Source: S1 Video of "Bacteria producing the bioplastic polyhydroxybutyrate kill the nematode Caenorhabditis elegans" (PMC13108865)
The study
The authors feed the nematode Caenorhabditis elegans different bacteria, with or without added metabolites such as lactate, and test how diet affects the worm's growth, gut and survival, in wild-type and nuc-1 mutant animals.

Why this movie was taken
It is the wild-type animal on Comamonas bacteria, apparently without added lactate (inferred from the caption and the other videos), for comparison with other diets and genotypes. The young adult was moved to this food as an L4 the day before and crawls freely on a thin bacterial lawn. It carries a GCaMP6 calcium sensor in the intestine (brighter when calcium rises), with no expression in the pharynx. Single panel: grey is brightfield; green is presumably the GCaMP signal overlaid. Recordings were made at 15 frames per second for 5 min, with brightfield and fluorescence acquired simultaneously; the playback speed and exact time span of this file are not stated. No clock or scale bar is visible in the two frames checked.

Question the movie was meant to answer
Does calcium in the intestine change over time in this animal, and if so, when and where along its length?

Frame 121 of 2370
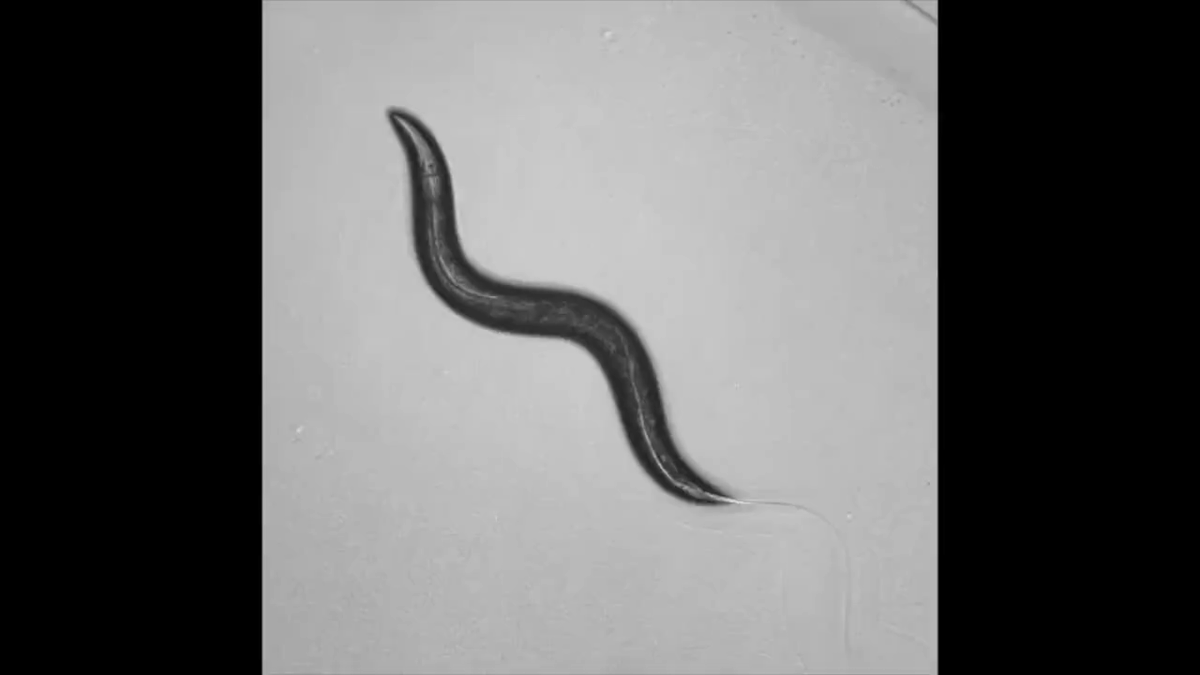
The intestine is the organ under test: a tube of 20 large epithelial cells running from the pharynx to the rectum, which absorbs food and also acts as a pacemaker. In well-fed worms in other studies, IP3-receptor calcium release starts in the posterior intestinal cells about every 45-60 seconds and spreads forward through gap junctions. The posterior cells then release protons that make the overlying body muscles contract; an anterior contraction and expulsion of gut contents follow, completing the defecation motor program. GCaMP6 should report each wave as a brief brightening, and this animal shows how the wild-type gut behaves on Comamonas.

At this moment the intestine shows no detectable GCaMP signal anywhere along its length, consistent with resting calcium between waves, although a weak baseline could lie below the display threshold. The gut lumen appears as a narrow, undistended line behind the pharyngeal terminal bulb and again toward the tail; at midbody, the gonad probably obscures it. The body wall muscles hold a smooth sinusoidal bend, and the track continuing behind the tail suggests forward crawling. The body shows no obvious shortening at either end, so nothing suggests a defecation contraction, but one frame cannot establish rhythm.

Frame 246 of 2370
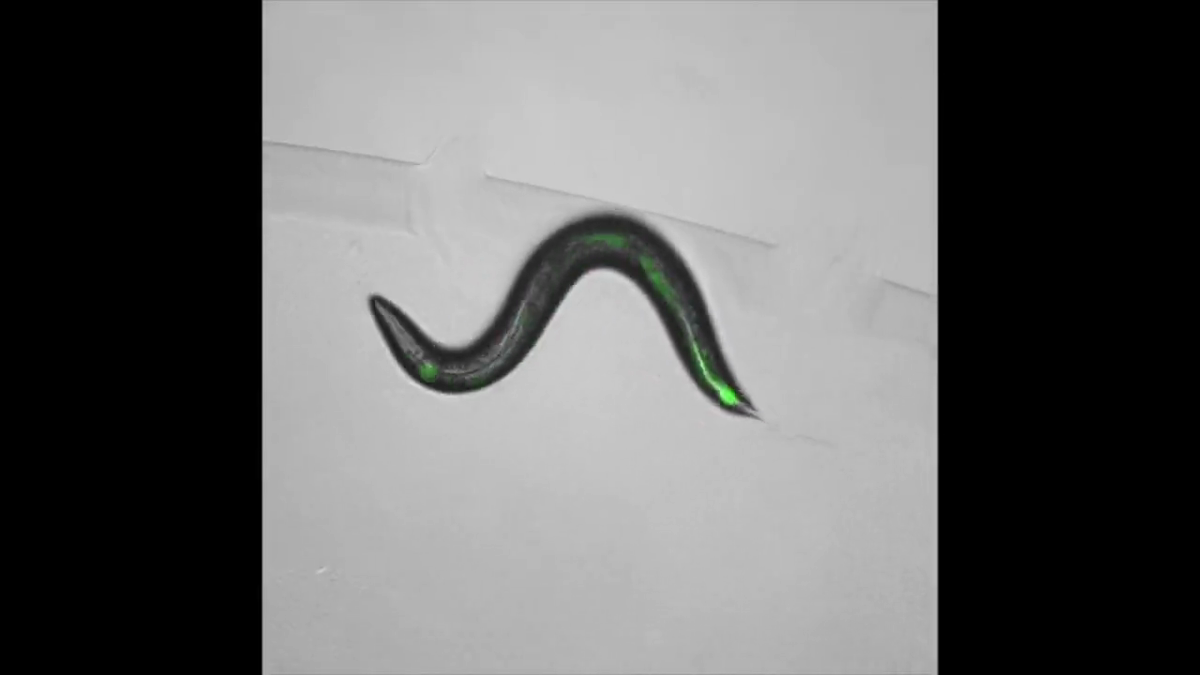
The intestine fires one full calcium wave, and the body muscles answer it in two steps, as in defecation. GCaMP6 rises first, weakly, in the foremost intestinal cells just behind the terminal bulb; the rearmost cells follow about 4 s later and brighten more strongly while the long middle stays dark. About 4-5 s after that the wave runs forward: the posterior half lights up, then the anterior half within about 1 s, with a dim midbody stretch where the gonad may mask it.

This sweep fits a tail pacemaker, with IP3-receptor release probably recruiting the other cells through gap junctions. The early anterior signal could be an independent rise or a lower detection threshold there.

As the wave crosses, the body shortens by about 6%, with its posterior half widened; it re-extends, then shortens again about 3.5 s later with the head end compressed. That order matches posterior, then anterior, body contraction. The worm also backs up briefly just before the wave and again at the second shortening; in other studies short retreats are coupled to this program (PMC4657007). No expulsion is visible.

Decay is slower and uneven, leaving the rearmost cells brightest, probably as pumps clear cytosolic calcium.

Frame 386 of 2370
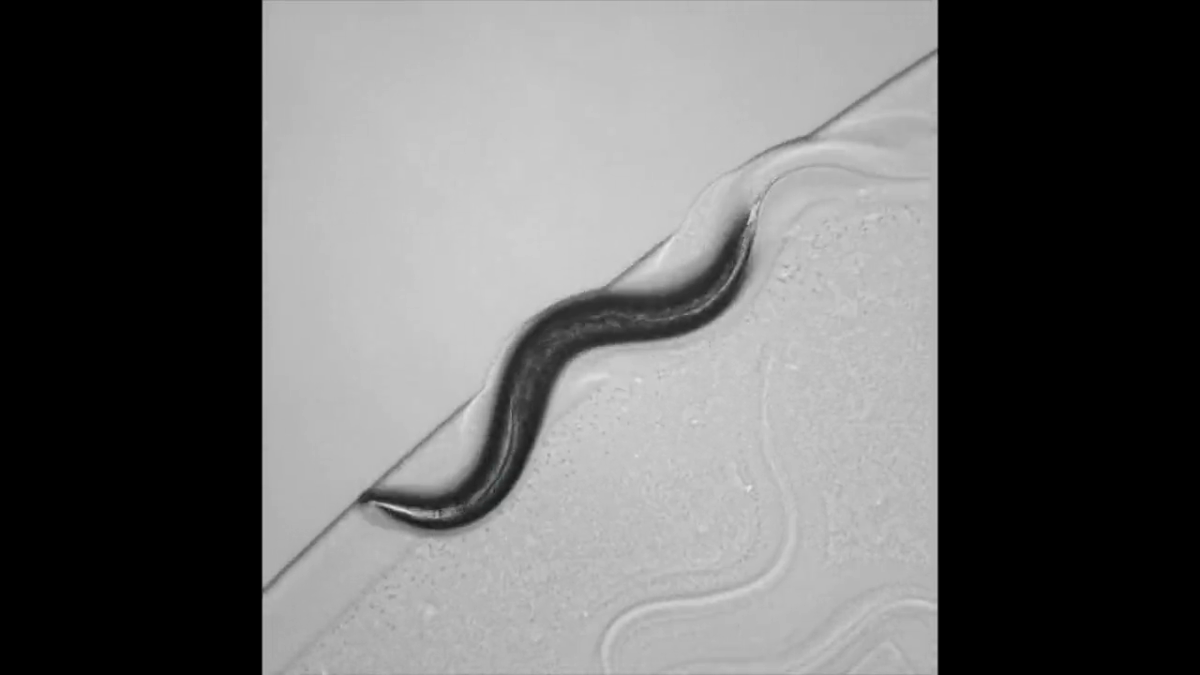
The intestine completes its recovery from the calcium wave and returns to rest, with the tail end last. GCaMP6 signal first drops out of the patches in the posterior midbody and nearly disappears from the foremost cells, while the rearmost cells stay bright; these level off for about 5 s, brightening slightly again by roughly 1.4-fold, then fade until no signal remains.

SERCA pumps are probably returning calcium to the ER, refilling the store needed for the next IP3-receptor release. The long posterior tail could mean a higher peak or prolonged release there, but stronger sensor expression would also keep those cells visible longer. A faint anterior glow seen briefly during the decline is too weak and isolated to count as a second wave.

Body wall muscles keep driving forward crawling, now at what is probably the lawn edge, so locomotion continues as gut calcium falls. No expulsion is visible, and timing the rhythm requires another wave.

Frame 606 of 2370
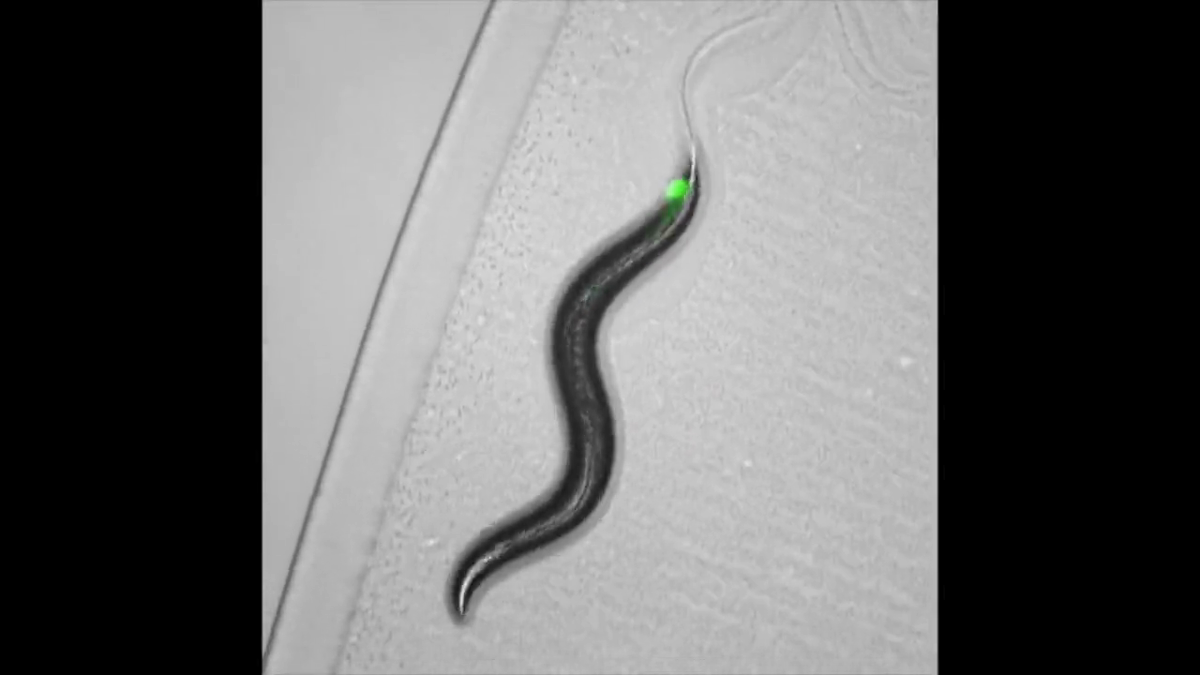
The intestine fires a second calcium wave, so the first was one cycle of a repeating rhythm. GCaMP6 flickers faintly in the foremost cells well before the wave and then persists there; the rearmost cells build up over about 8 s while the middle stays dark. The posterior half then lights up, and the anterior half follows within about 1 s, except for a dim midbody stretch. The two peaks are about 323 frames apart, or 43 s at this playback, close to the usual defecation period.

The repeated early anterior rise makes chance unlikely, though preferential detection there remains possible. The tail is still the likely pacemaker, because the gut-wide spread again starts there and moves forward.

The muscles respond again: the body shortens by about 5% as the wave begins, re-extends, and shortens by about 6% some 4-5 s later, as expected for posterior and then anterior contraction. The worm backs up for about 1 s as the wave spreads, then resumes crawling away from the edge.

Clearance again leaves the rearmost cells lit last. They look brighter now than just before, through either renewed release or a change in body orientation. Expulsion cannot be confirmed.

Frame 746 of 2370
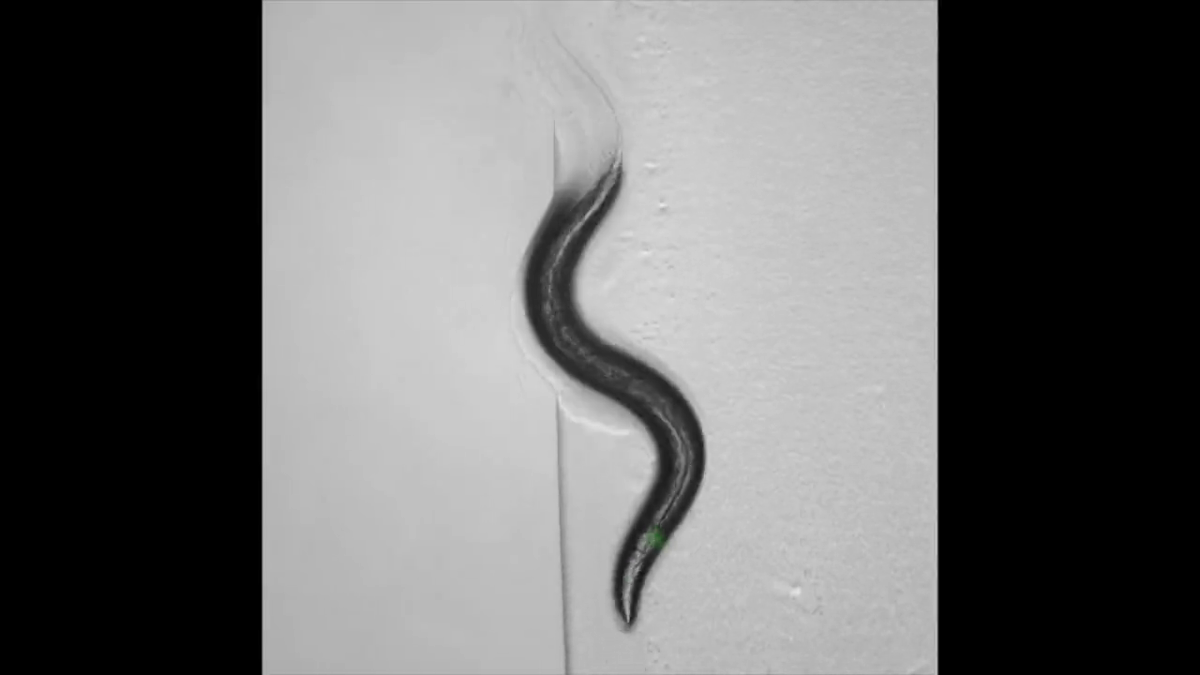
The intestine clears the last calcium of its second wave at the tail, then shows a separate, local rise at its front end. GCaMP6 in the rearmost cells shrinks to a trace and disappears with no further rebound, while the foremost cells, just behind the terminal bulb, light up faintly, become undetectable, return clearly and then dim. The rest of the gut stays dark, so this is not a third wave.

This supports the foremost cells having their own activity between waves, probably small IP3-receptor releases that fail to recruit their neighbours. The faint anterior glow I set aside after the first wave may have been the same activity. The brief loss coincides with a sharp head bend, so tilt or focus could explain part of the fluctuation. Whether these rises help trigger the next wave or merely precede it is unresolved.

Body wall muscles turn the head toward a boundary in the substrate and then back, carrying the worm along it. No defecation contraction or expulsion is evident.

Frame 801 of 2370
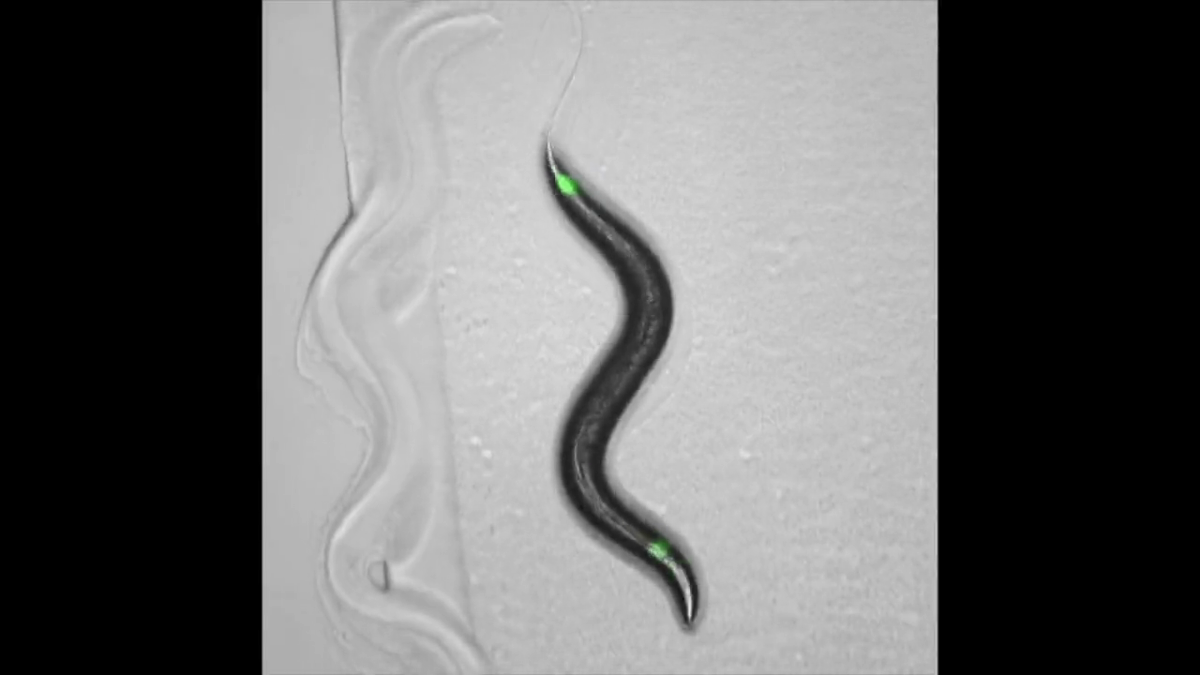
The intestine is entering a third cycle: its rearmost cells have begun a strong calcium rise while the long middle is still dark, just as they did before the two earlier gut-wide waves. GCaMP6 in the foremost cells stays weakly lit through the wait. The tail cells then climb from no clear signal to nearly tenfold above their first detectable level within about 25 frames, or roughly 3 s at this playback.

The anterior activity I described as failing to recruit its neighbours now looks more like a sustained lead-in to the wave. It does not spread visibly toward the tail, so the rear cells probably fire on their own IP3-receptor clock, although a weak signal in the middle could go undetected. The foremost cells brighten again as the tail ignites, but only back to about the level of their earlier peak, so this is weak evidence for coupling between the two ends.

Body wall muscles keep driving forward crawling away from the substrate boundary, with no clear posterior shortening yet.

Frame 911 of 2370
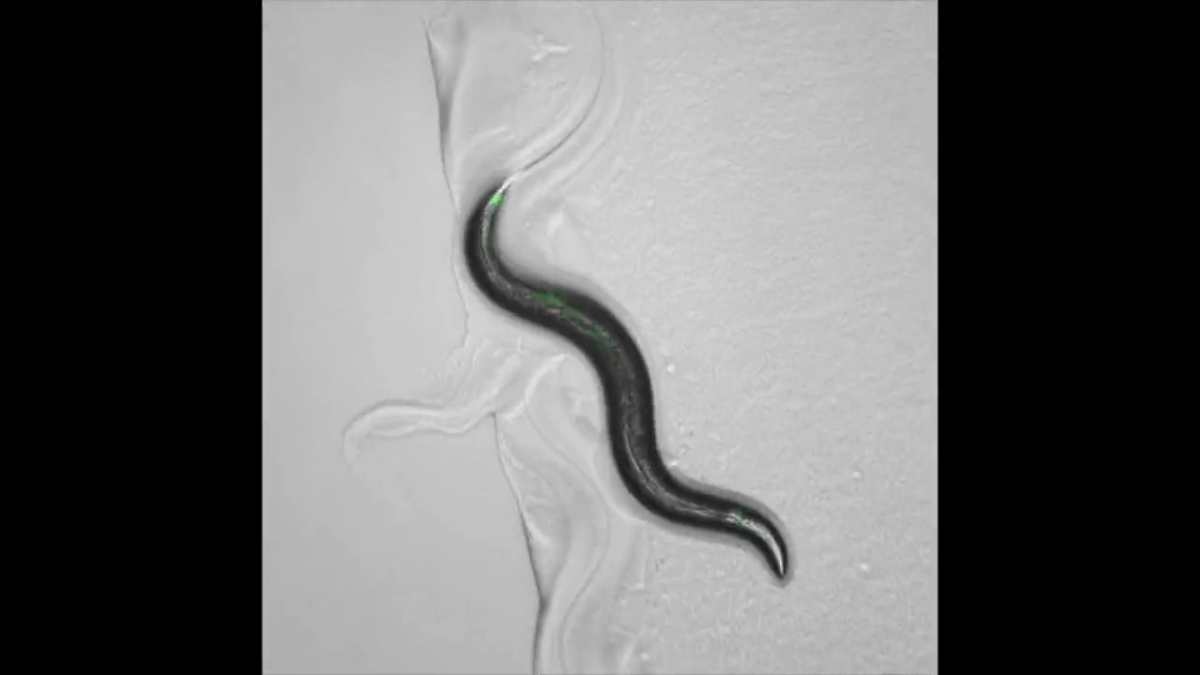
The intestine completes its third gut-wide calcium wave and is well into recovery, so the cycle repeats. GCaMP6 keeps building in the rearmost cells, about 9 s in all, while the middle is dark; the signal then extends forward through the posterior half and reaches the anterior gut within about 8 frames, or 1 s. This clear tail-to-head order supports a posterior start, with IP3-receptor release probably recruiting neighbours through gap junctions. The foremost cells stay lit across a dark gap from the next bright cells, so the front may fire semi-independently, although weak expression could also create the gap.

Clearance takes longer than ignition. The anterior gut behind the foremost cells dims before the posterior half, leaving only weak patches there and small signals at both ends. The rearmost cells are less dominant during this decline than in earlier waves.

The body shortens by about 3% as the wave crosses, re-extends, and shortens again about 4 s later with the head end compressed, as posterior and anterior contractions would produce. Soon after, the worm backs up off the edge and bends its head sharply, then crawls forward on a new heading. No expulsion is visible.

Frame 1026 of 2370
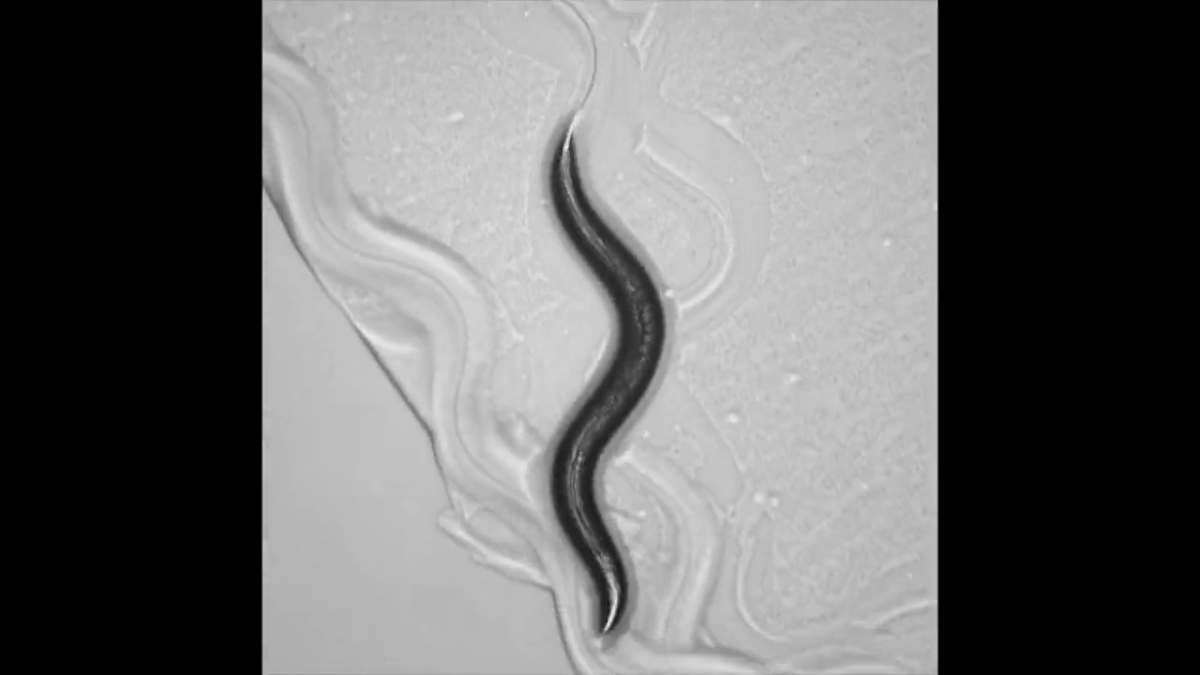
The rearmost intestinal cells undergo a strong calcium rebound before the gut comes fully to rest, so calling the tail less dominant in this decline was premature. GCaMP6 there goes from a small patch to an intense, longer signal, about sevenfold, within roughly 16 frames (2 s), while the posterior midbody patches fade to a trace and the foremost cells go dark. The tail then shrinks back and is undetectable about 60 frames (8 s) later.

Brightening while the rest of the gut dims argues against a gut-wide rise. A similar rebound late in the second wave favours renewed IP3-receptor release in the pacemaker region, which probably fails to spread because neighbouring cells are still refractory. The tail also unbends meanwhile, so orientation may contribute.

The whole gut then stays dark, with no anterior lead-in yet. Forward crawling continues, and no expulsion is visible.

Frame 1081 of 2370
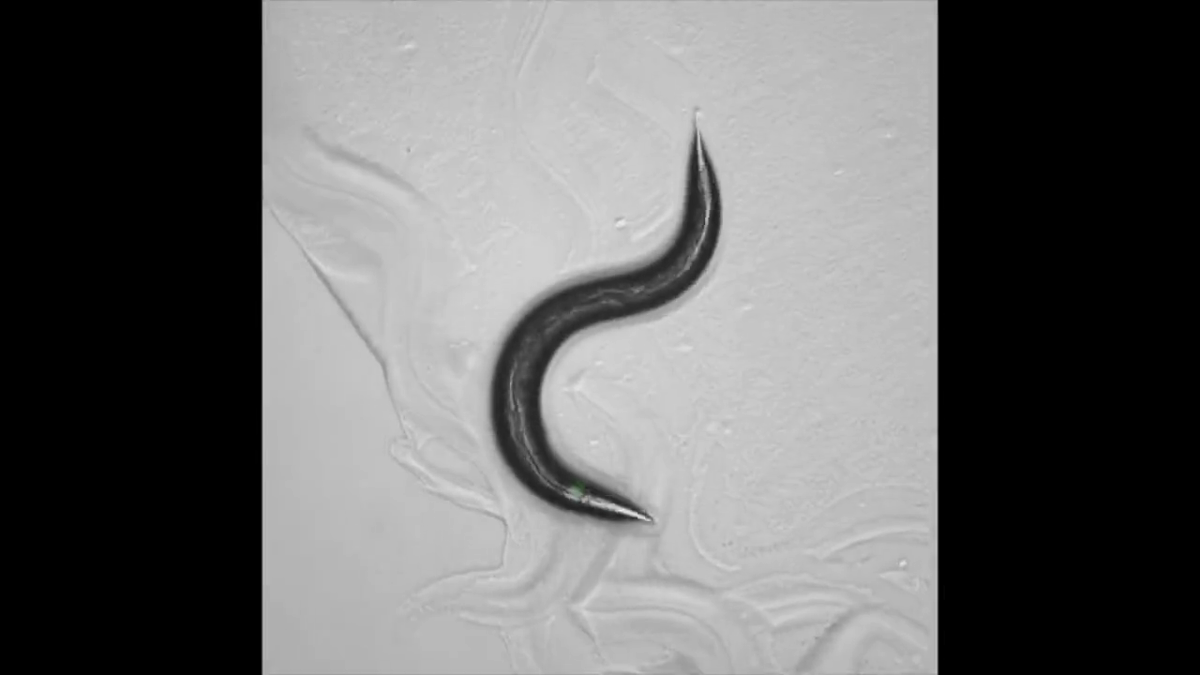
The foremost intestinal cells begin another local calcium rise while the rest of the gut stays at rest, so the anterior lead-in that was missing has returned. GCaMP6 first shows as a trace just behind the terminal bulb, becomes undetectable, then reappears as a clearer small patch; the rearmost cells remain dark. This fits the pattern before the second and third waves, probably small IP3-receptor releases as stores refill. The brief loss comes as the front of the body bends, so tilt or focus may contribute, and no fourth wave has started yet.

Meanwhile, the motor system switches from forward crawling to a reversal. The head goes past the lawn edge, then the whole worm backs up tail-first onto the food and swings its head sharply to a new heading. In other studies, worms often reverse at a lawn edge, with sensory neurons driving backward command interneurons such as AVA. Earlier anterior rises occurred during forward crawling, so a reversal is not required for them. No expulsion is visible.

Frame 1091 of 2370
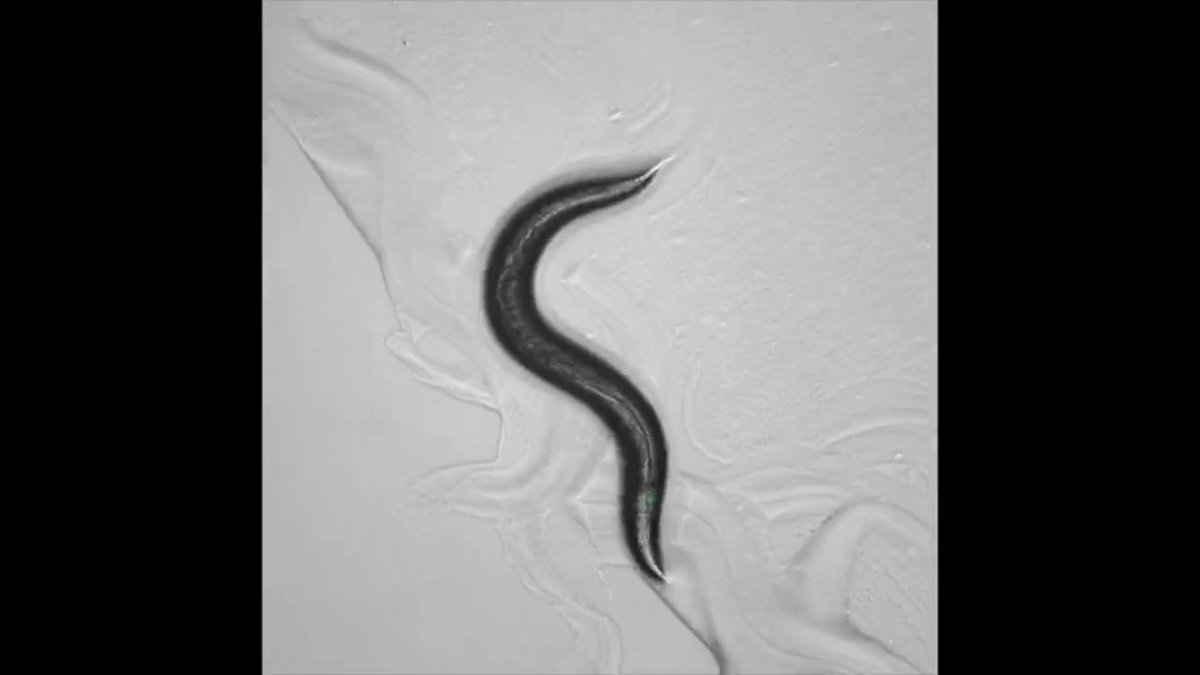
The foremost intestinal cells keep up their local calcium rise while the rest of the gut stays at rest, so the fourth wave has not started. The GCaMP6 patch just behind the terminal bulb remains weak and about the same size, and neither the middle nor the rearmost cells light up. In the third cycle, the wave became evident when the tail cells ignited, so the pacemaker region is probably still refilling its stores or below its IP3-receptor release threshold.

The motor system, meanwhile, has switched back from reversal to forward crawling. The head leads the body toward the substrate boundary and the tail follows the same path, covering roughly a quarter to a third of a body length. The anterior signal persists through this change of direction and a clear change in head bend. That weakens bending as the sole explanation for its earlier loss and suggests that the rise does not depend on crawling direction. No posterior contraction or expulsion is evident.

